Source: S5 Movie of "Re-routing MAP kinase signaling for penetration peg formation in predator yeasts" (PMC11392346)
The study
The authors study Saccharomycopsis schoenii, a yeast that, when starved, can attack and kill other yeasts through a narrow outgrowth called a penetration peg. They delete signalling genes and film the mutants with prey, Saccharomyces cerevisiae.

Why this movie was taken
It shows an S. schoenii strain lacking the transcription factor gene SsSTE12, mixed with S. cerevisiae on a solid medium slide containing calcofluor white. S. schoenii cells are elongated; S. cerevisiae cells are ovoid. The prey carry histone H4-GFP, which marks the nucleus; the authors use its presence as a sign that a cell is alive. Calcofluor white binds chitin in the cell wall and stains prey walls more strongly than predator walls; bud scars, septa and pegs can stain brightly. The two panels show the same field, apparently brightfield (DIC) plus GFP on the left and calcofluor white plus GFP on the right, all in greyscale. The printed clock is in minutes, from 0' to 236', about 4 min per frame. Scale bar length is not stated for the movie.

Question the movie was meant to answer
How do mutant predator cells and prey cells behave when in contact over about 4 h, and what happens to the prey's nuclear signal?

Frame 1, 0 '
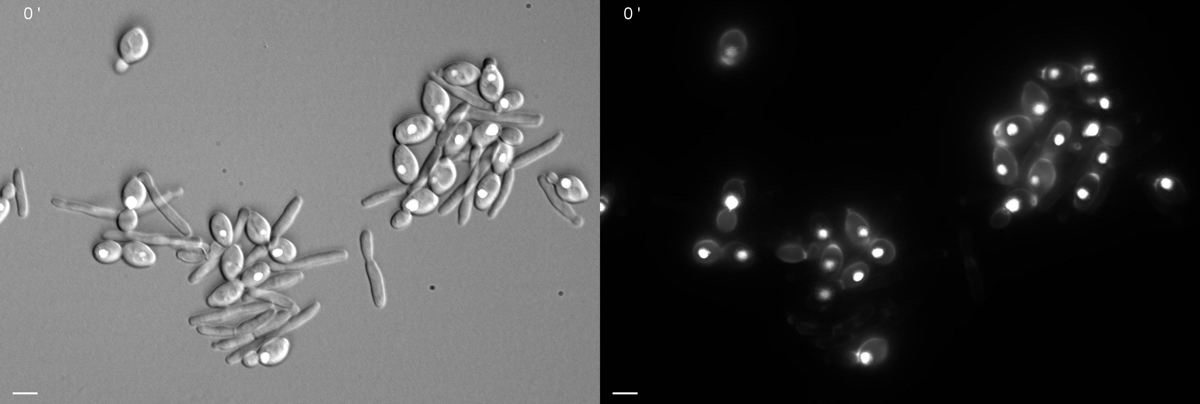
Two yeasts share this surface: elongated *Saccharomycopsis schoenii* predators and ovoid *S. cerevisiae* prey. A starved wild-type predator that touches prey can push a narrow peg through the prey's wall, kill the cell and presumably feed on its contents. In other fungi, Ste12 acts at the end of MAP kinase pathways that drive mating, filamentous growth or host invasion, so deleting SsSTE12 asks whether predation also needs this regulator. If it does, predators should touch prey without making pegs, and prey should keep their nuclei. If it does not, prey in contact should lose H4-GFP one by one.

At the start, contact is already extensive, with predators wedged between and alongside prey in several clusters. Nearly all clustered prey hold a compact H4-GFP nucleus, so by the authors' criterion they are alive. Several carry buds, and in one at the edge of the largest cluster the nucleus sits at the neck while the bud has none, as expected before nuclear division. Calcofluor outlines the prey walls; the bright polar crescents and small ring are probably bud scars, and I see no clear peg. The isolated budded prey shows only a blurred H4-GFP patch near its bud neck, probably a nucleus out of focus.

One shrunken, flattened ovoid cell lying against predators has no H4-GFP. Its wall takes up calcofluor as prey walls do, so it is probably a prey that died before filming. A small bright spot marks the pole facing the predators; bud scar or old attack site cannot be told apart.

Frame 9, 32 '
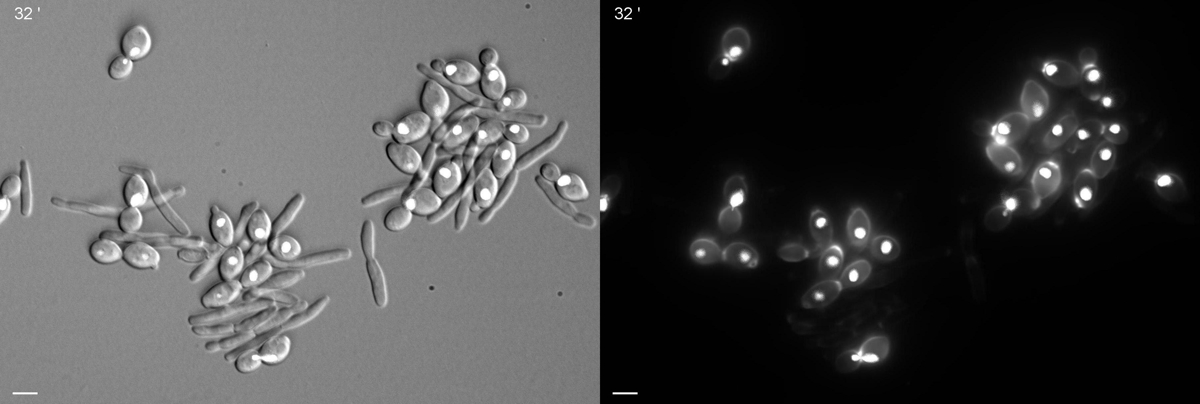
Prey in direct contact with the mutant predators are still running their cell cycle. In the largest cluster, the prey whose nucleus sat at the bud neck enters anaphase: its H4-GFP stretches through the neck at 12' and is two separate masses by 16', one in mother and one in daughter. At 32' the budded prey below the stacked predators has chromatin drawn through its neck in the same way. A prey on the cluster's outer edge pushes out a new bud, and existing buds enlarge, so these cells are still building wall and probably drawing on nutrients in the medium. Away from the predators, the isolated prey's nucleus sharpens by 12' and extends into its bud by 32'.

I see no prey clearly lose its nucleus, and no new peg. The predators are not dormant either: one lying free at the field's edge lengthens by about a sixth, and a bent one beside a budded prey pushes a new arm from its end. Growth at cell ends therefore continues without Ste12, while attack is not seen, though half an hour may be too short to tell. For comparison, in the paper's S2 movie, where attacks occur, a prey touching a predator loses its H4-GFP between 0' and about 48'.

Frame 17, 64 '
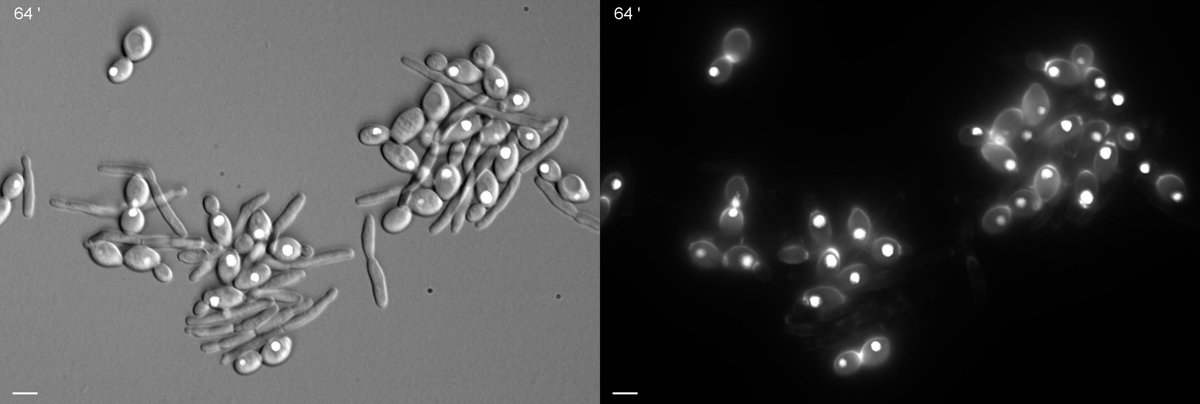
The prey now pass through mitosis and start new buds while still touching predators, so contact with SsSTE12-deficient cells has not stopped their cell cycle. At the largest cluster's edge, the prey beside a predator pushes H4-GFP chromatin through its neck at 40-44', stretches it by 48' and has two separate masses by 52', which is rapid spindle elongation. A prey at the top of that cluster follows between 48' and 56', and another on its outer edge has a nucleus in its bud by 60'. The division under the stacked predators, caught at 32', is resolved by 40'. Not every anaphase is fast: in the smaller cluster, one prey draws chromatin through its neck at 40' and still holds a dumbbell there at 64'. Small buds also emerge from prey in the other clusters.

Some nuclei dim, and the isolated mother shows none after its bud receives one; with divisions ongoing, focus is likelier than death. The predators keep extending at their ends; the free one at the field's edge is now about a quarter longer than at the start. I see no clear peg or kill. This strengthens the case for impaired predation, though without a wild-type comparison here.

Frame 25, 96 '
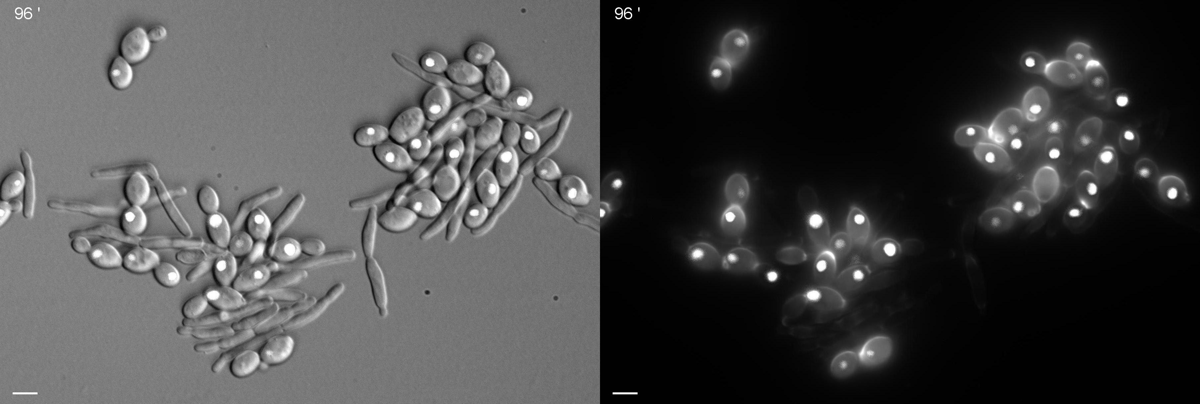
The prey keep dividing among the SsSTE12-deficient predators, so contact alone is still not killing them. At the top of the largest cluster, a prey nucleus reaches the bud neck by 76', stretches through it at 80' and is two masses by 84', the bright one in the bud and the dim one in the mother. A prey lower in that cluster holds its nucleus at the neck until 84', then shows two masses by 92'. In the smaller cluster, another bud receives its nucleus between 84' and 92'.

The isolated mother grows a new bud from about 76' and shows a faint nucleus again, supporting defocus rather than death. One large prey among predators loses visible H4-GFP between 68' and 76', just as a nucleus appears beside it, probably in its daughter. Its own nucleus may be out of focus, but death is not excluded.

The bright calcofluor cap appearing by 92' is probably a scar turned into view. Some predators lengthen slightly; I see no clear peg.

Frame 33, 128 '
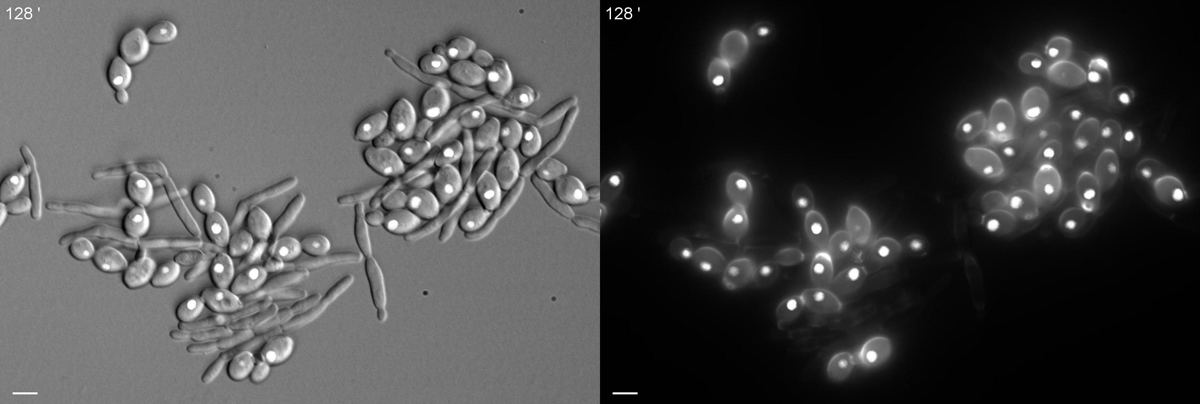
The prey population is still growing among the SsSTE12-deficient predators. In the middle cluster, one prey stretches its chromatin through the neck at 100' and has two nuclei by 108'; the prey above the stacked predators completes the same step by 112'. At that cluster's outer edge, another is in anaphase at 124' and has separate nuclei at 128', so segregation still takes only minutes.

The isolated mother passes a nucleus into her second bud by 124', while her first daughter, budding from about 108', has become a mother herself. Another small bud emerges from the prey pair below the predators.

The large prey without a nucleus at 96', apparently the one I flagged as possibly dead, regains a faint H4-GFP spot by 108' that brightens by 124', so defocus or nuclear movement now explains its loss better than death.

Some predators lengthen, and one at the edge probably buds at its tip, suggesting growth continues without Ste12. I see no clear peg or kill.

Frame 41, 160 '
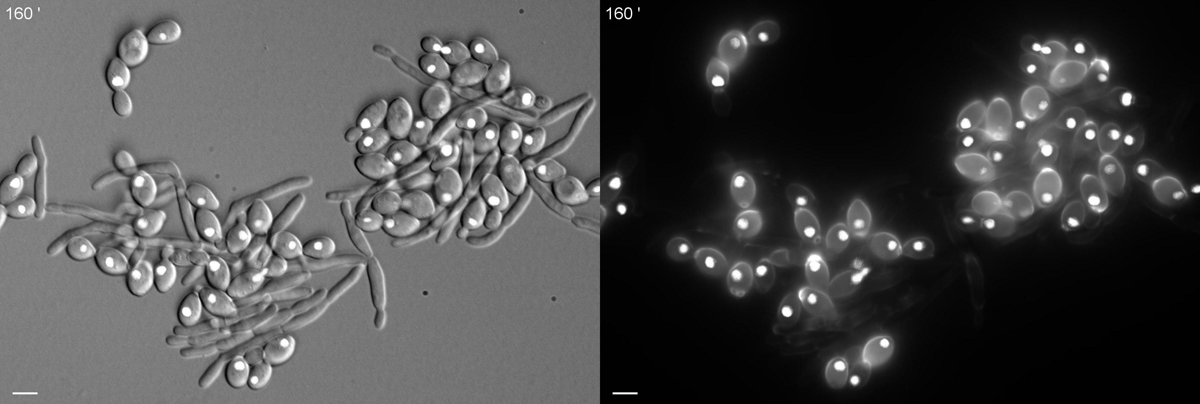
The prey are dividing in near-parallel among the SsSTE12-deficient predators. In the largest cluster, the prey with the bright calcofluor cap separates its nuclei between 144' and 148'. The large prey below the top group delivers a nucleus into a bud by 156', leaving a dimmer one behind. At the cluster's lower edge, chromatin extends through the neck at 156' and is two masses by 160', while a prey at the top is caught in anaphase. Below the stacked predators, a small bud receives its nucleus by about 144-148', and new or enlarging buds show that wall growth continues, even away from predators in the isolated chain.

The nucleus-free shell present since the start is now being dented by a prey's growing bud from about 152'. Its wall folds under this push, as expected of a dead cell without turgor, while its living neighbours stay rounded.

Two nuclei need watching. A shared one in the lower pair of the largest cluster becomes dim and diffuse at the neck, perhaps an out-of-focus division. In the middle cluster, one prey's H4-GFP turns blurred from 148' and irregular by 160'; a tilted anaphase or movement is possible, but so is damage. I see no peg there. The predators keep growing, the free one at the field's edge by about a seventh in this half hour.

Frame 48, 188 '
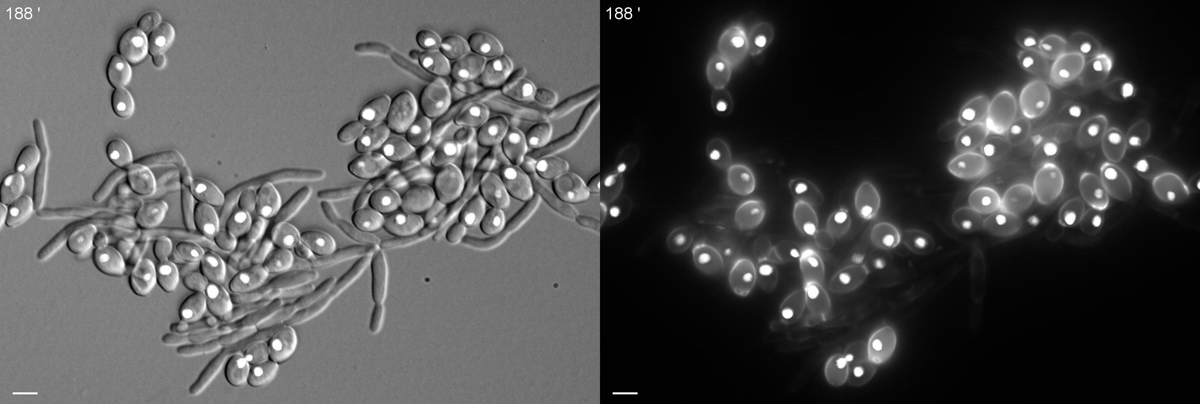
The flagged irregular H4-GFP in the middle cluster was mitosis, not damage: the chromatin is a dumbbell at the neck at 164', stretches apart by 168', and sits as separate masses in mother and bud by 172'. The dim shared nucleus in the largest cluster's lower pair was also a division, with one nucleus in each cell by 168'.

Other prey touching SsSTE12-deficient predators also segregate chromosomes. The prey at the smaller cluster's upper edge sends a bright nucleus into its bud between 168' and 176', leaving a dim one in the mother. In the middle cluster, a cell with a bright calcofluor cap stretches its chromatin at 184' and has a second nucleus in a new bud by 188'. Below the predators, another pair enters anaphase by 188'. The prey caught in anaphase at the top of the largest cluster is slow: its dumbbell stays across the neck from 160' and resolves only at 188'. In the isolated chain, the lowest bud gains a nucleus by 176', while the mother starts a third bud and her second daughter starts her first.

One nucleus turns diffuse at 164' but is compact again by 180', so dimming alone is not death. A large prey low in the largest cluster loses its bright nucleus between 172' and 180', just as a blurred one appears in a small cell at its lower pole, and a faint spot returns at 188'; division is the likeliest reading. Meanwhile the growing bud crushes the empty shell to a fold. I see no clear peg, and the predators continue to lengthen.

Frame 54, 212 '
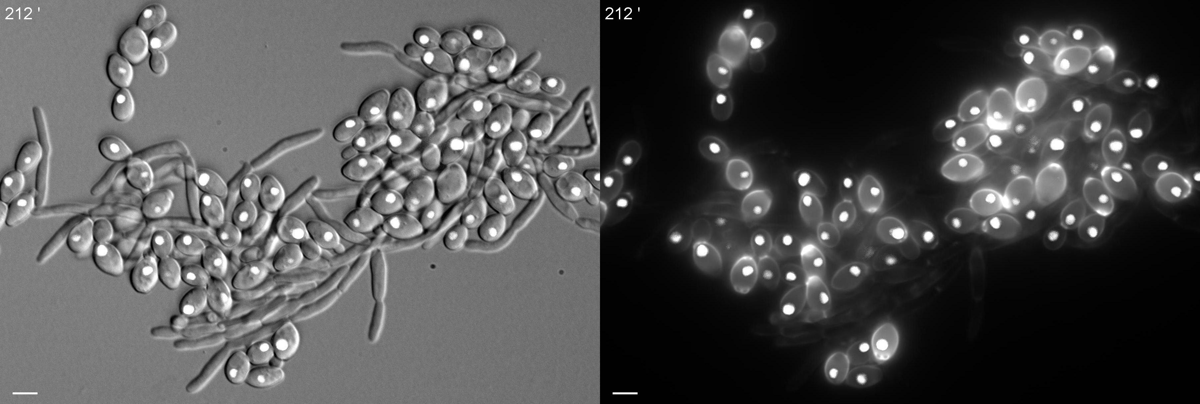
Mitosis comes in a burst among prey still packed against SsSTE12-deficient predators. In the middle cluster, four cells segregate their H4-GFP within about 12 min: one has chromatin through its neck at 200' and separate nuclei by 204', while three others divide between 200' and 208'. Two of those had held a nucleus near the neck for many minutes, fitting a slow approach followed by fast spindle elongation. The pair below the predators finishes by 196', and prey at the largest cluster's edge divide between 204' and 212'. In the isolated chain, the top bud shows a nucleus by 208'.

Several large prey that looked empty in the largest cluster now show nuclei, again favouring defocus. The one low in that cluster shows only a faint spot at 208' and none at 212', so focus probably still hides its nucleus.

The abrupt change is in a predator. At the largest cluster's outer edge, two predator cells joined end to end are smooth until 204'; by 208' the pair has hinged sharply at its septum and the outer cell has turned dark and beaded, staying so at 212'. A change this fast, with the cell still sharply focused, suggests mechanical damage or death of that predator cell rather than tilt, perhaps as growing prey strain the septum. I see no clear peg or kill of prey.

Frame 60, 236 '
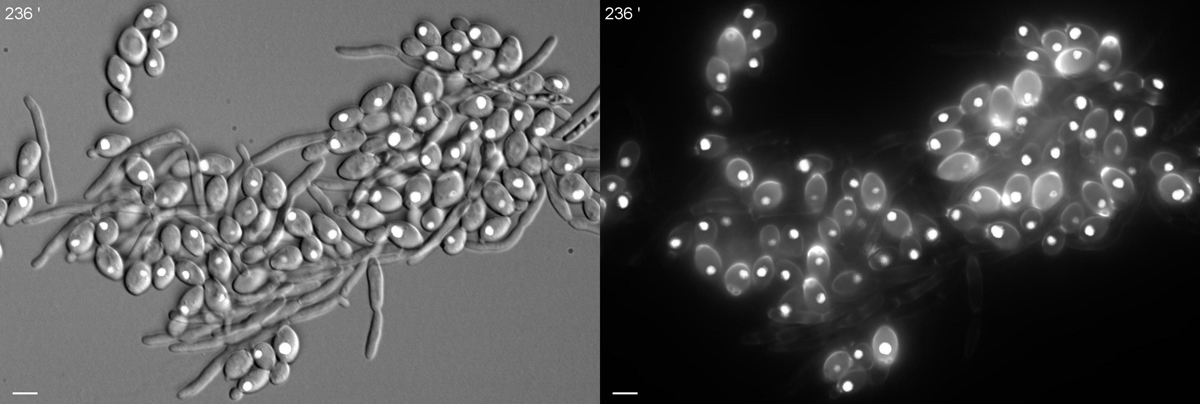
The prey finish the movie alive and dividing against SsSTE12-deficient predators. In the smaller cluster, now merged with the middle one, one prey draws chromatin through its neck at 220', and a middle-cluster prey has a dumbbell at 224' that separates by 228'. Deep among predators in the largest cluster, a nucleus elongates at 224' and splits into two masses by 228', which then move apart. In the isolated chain, the second daughter stretches her chromatin at 228', passes it through the neck at 232' and has two nuclei by 236', so prey inside and outside predator contact still complete mitosis.

The large low prey shows a faint H4-GFP spot at 236', favouring survival with an out-of-focus nucleus. Many middle-cluster nuclei dim together at the end as the whole area loses sharpness, again defocus rather than death.

The cells that visibly deteriorate are predators. At the outer edge, the beaded cell comes away from its partner at the septum by 220' and stays beaded. Close by, a second predator that is smooth at 228' is dark, beaded and shrunken by 232'. Such sudden collapse looks like death or lysis; its cause is not visible, and most other predators stay smooth and keep growing. Over about 4 h I see no clear peg or kill of prey, consistent with predation needing Ste12. Without a wild-type control in this field, though, nutrient conditions that suppress attack cannot be excluded.

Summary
*Saccharomycopsis schoenii* normally kills by pushing a peg through a prey wall. Here predators lacking SsSTE12 lie wedged among *S. cerevisiae* for about 4 h, and the prey continue to proliferate. At 0' most clustered prey hold a compact H4-GFP nucleus and several carry buds; one empty, nucleus-free shell is probably a prey that died before filming. In one prey touching predators, the chromatin stretches through the neck at 12' and forms two masses by 16'. Others follow at 44-52', 76-84', 100-108' and 144-148', then in a burst at 200-208' and again at 220-228'. Segregation usually takes 4-8 min once chromatin enters the neck, but two prey hold a dumbbell there for nearly half an hour (40-68' and 160-184'). About 25 prey, several with buds, become roughly 90 cells including buds, about a threefold rise, and the isolated mother, budding about every 90 min, founds a chain of six. Nuclei that dim or vanish mostly reappear, as at 108' and 236', which fits division or movement through focus. Predators grow throughout: one free cell nearly doubles in length, and others extend and form septa. At the end, a few predator cells at one edge abruptly turn dark and beaded.

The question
The movie answers it largely, but only for this field. Mutant predators touch prey throughout, I see no clear penetration peg, and prey keep or regain nuclear H4-GFP while dividing (compare 0', 128', 188' and 236'; divisions at 12-16', 100-108' and 200-208'). No prey death during filming is established, and the shell was empty from the start. The paper's other movies give the contrast. In S1, a prey in contact gains a bright calcofluor spot at the contact by 24' and loses its nucleus by about 48'. In S2, and in the wild type of S3, prey in contact also lose H4-GFP and turn granular, though some survive. A similar loss would have been visible here. A few nuclei cannot be followed continuously in the crowded, single-plane view, so a rare kill could be missed. The result supports a need for SsSTE12 in predation. Wild-type and complemented predators on the same slide would settle whether the medium contributes, since nutrient limitation triggers attack (PMC6508603).

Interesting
1. *Predators grow without visible kills.* *S. schoenii* lacks the sulfate assimilation pathway (PMC6508603), so growth needs organic sulfur from reserves, the medium or compounds released by prey. Growth is certain, its source unknown. Measure mutant elongation with and without prey, and on media with and without methionine.

2. *Some predators, not prey, seem to die.* One cell is smooth at 204' and beaded by 208', after which it comes off at its septum; a second collapses between 228' and 232'. The speed makes tilt or slow vacuolation unlikely and favours rupture or death. Whether crowding, failure to feed or loss of Ste12 causes it is unknown. Add a viability dye, and compare wild type with mutant, alone and with prey.

3. *Some large prey with strongly stained walls show weak or intermittent nuclei, while their buds' nuclei are bright.* These may be older mothers whose large vacuoles displace the nucleus, or mothers and buds may lie at different heights. Confidence is low. Z-stacks with integrated H4-GFP, bud-scar counts and a vacuole dye would separate these from true signal loss.

